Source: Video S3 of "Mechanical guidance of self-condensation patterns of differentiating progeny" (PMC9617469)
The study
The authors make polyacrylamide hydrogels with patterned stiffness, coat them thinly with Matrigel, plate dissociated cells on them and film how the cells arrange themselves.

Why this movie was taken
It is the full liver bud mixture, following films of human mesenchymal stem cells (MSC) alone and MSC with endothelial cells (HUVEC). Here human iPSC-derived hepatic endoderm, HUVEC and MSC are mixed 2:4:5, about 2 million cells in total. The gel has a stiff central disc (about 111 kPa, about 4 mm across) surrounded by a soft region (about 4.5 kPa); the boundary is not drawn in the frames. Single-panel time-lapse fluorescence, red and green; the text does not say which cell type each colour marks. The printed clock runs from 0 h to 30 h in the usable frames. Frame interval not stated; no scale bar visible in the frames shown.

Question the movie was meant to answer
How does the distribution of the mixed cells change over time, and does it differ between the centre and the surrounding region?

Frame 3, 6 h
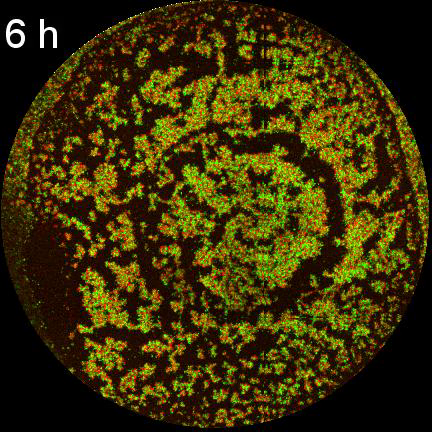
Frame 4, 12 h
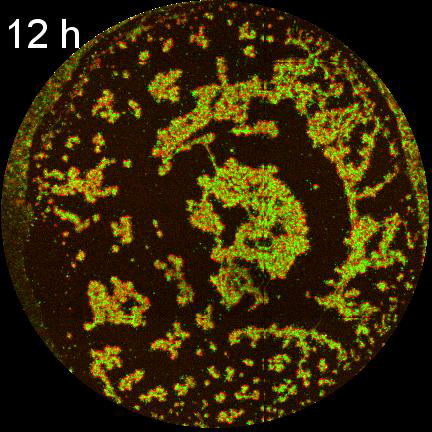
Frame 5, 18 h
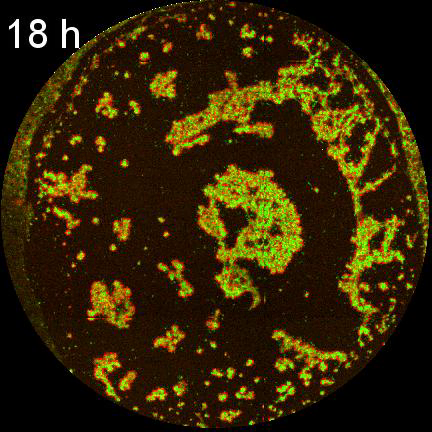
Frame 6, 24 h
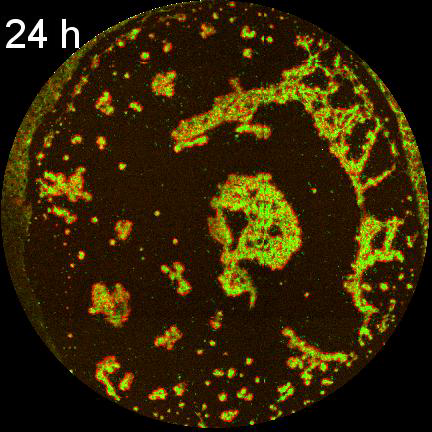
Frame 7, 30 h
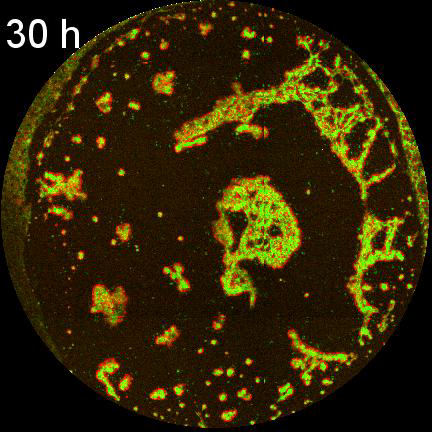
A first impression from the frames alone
One label forms a growing outer margin around masses in both regions, while interiors stay mixed. Seen: the two labels share edges at 6 h. One reaches slightly beyond the other at 12 h, then outlines essentially every sizeable mass on all sides from 18 to 30 h. The background does not mention sorting. Established: cell types with different cohesion or cortical tension can sort, with the less cohesive type outside. Inference: one population may envelop the condensate or spread beneath it along the gel. Because it appears in the centre and the surround alike, it would be an intrinsic sorting step that starts after condensation rather than a response to stiffness. Thickening masses with channels at different focal depths remain a serious alternative.

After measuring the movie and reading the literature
Red label rims nearly every liver-bud clump
In one movie of mixed liver-bud cells, 48 of 55 clumps at 30 h had a clearly redder edge than middle (8 of 99 at 6 h), but the paper's one close-up of this mixture shows a green edge, so cell sorting cannot be told from the two colours being seen at different depths.

Whether the red margin is cell sorting could not be tested: there is no z-stack, label swap or second liver-bud movie, and the paper's one close-up shows the opposite edge. The margin itself is there in the pixels.

At 6 h, with the cell layer broken but flat, red and green outlines coincide to about 0.1 px. They separate, red outside, to about 0.5 px at 12 h and 1.1-1.3 px at 30 h, with nothing added at 36 h. That is roughly one cell width, if the 3 h ring marks the 4 mm disc. Mass by mass, the edge is clearly redder than the core in 8 of 99 at 6 h and 48 of 55 at 30 h, with none clearly reversed from 12 h on. All sides are red in 47 of 55, not all. Pooled centre and surround agree, but the centre holds only five masses. Two counts are less kind: an intensity-difference score passes only 12 of 55, and red was already more than 15% wider in 46 of 99 at 6 h. Interiors are not simply mixed: green narrows into cords in the surround network.

Figure 5A identifies red as hepatic endoderm, green as MSC, HUVEC unlabelled. Contracting MSC could leave hepatic cells outside, as fibroblasts take the core in some mixed spheroids. Consistent with this, S2, where MSC are red, has no red rim.

Figure S5D disagrees. A confocal view of the same mixture has a green/yellow edge with red inside. Its time and plane are unstated, so a skirt at the gel surface survives; a full hepatic envelope is not supported.

A depth account fits the movie at least as well. As masses thicken, channels sampling different depths would draw two sharp outlines of different size. Edge widths indeed stay constant while outlines part, and halo excess rises with mass area. Against it, S2 leans the other way and the largest masses do not show the largest area ratio. Lateral shift, chroma coding and pixel clipping do not explain the rim.

I commit to about 50% depth or thickness, 38% sorting or skirt, the rest minor causes. The paper mentions internal segregation and shows S5D, but the text read does not report this rim. If real, it is a new case of a familiar kind. A z-stack at 6, 12 and 30 h with swapped labels would decide.

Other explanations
1. Real sorting or a basal skirt, about 38%: green MSC contract inward and red iPS-HE stay at the edge or along the gel. Against first: S5D's edge is MSC-coloured, so full envelopment is unsupported; a skirt at the gel plane, another time or another sample could reconcile them. For: at red 90-105 mean green falls 89 to 65 between 6 and 30 h while at red 120-135 it is 117 then 123; green narrows into cords; S2, where MSC are red, has no red rim. Mechanism (tension or adhesion) is untested.
2. Common thickness with a saturating red channel, about 5%: against, under 1.5% of core red pixels are at 250 or more, and green clips more (5% at 30 h); the red-green relation changes with time. Display nonlinearity is not excluded.
3. Codec chroma, lateral shift or plain red blur, under 3%: a simulated 4:2:0 null gives equal edges; shift at most 0.25 px; isolated dim specks are not wider in red (6-14 spots per frame). The mild red-wider area at 6 h (46 of 99) shows that some bias exists.
4. Label loss or dying cells at the edge, about 4%: untested.

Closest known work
Nearest by system: PMC9617469 (source, opened): same mixture and gel; states internal segregation and shows it in S5D, with the opposite colour at the edge. Left as new: the timed red rim (6-18 h onset) and its near equality on both stiffnesses, in one movie.
Nearest by mechanism: PMC13684131 (opened): fibroblasts mixed with epithelial-like tumour cells collect in the core, but stay mixed with mesenchymal-like cells; no liver bud or patterned gel.
PMC6315484 (opened): in MSC/endothelial spheroids a minority of endothelial cells tends to the periphery; no hepatic cells.
PMC13533262 (opened): HepaRG/HUVEC/MSC spheroids; HUVEC segregation depends on cell ratio.
PMC9869720 (opened): iPSC liver buds; the passages searched report no layer order.
Asai et al. 2017 and the Takebe papers were not found in the searches and not read, so an earlier report there is possible.

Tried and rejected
Rejected as main causes: lateral shift, 4:2:0 chroma (simulated), plain red blur (edge widths; specks), pixel clipping. A mainly stiffness-driven effect is not supported: pooled centre and surround differ by about 0.1 px, though the centre has only 5 masses at 30 h. The first per-mass score (halo above zero) had no 6 h baseline and too low a bar; it was redone with a baseline and own-core normalisation. S2 is a weak swap control because label, mixture and shape change together. S5D was judged by eye; figures are not available to scripts.

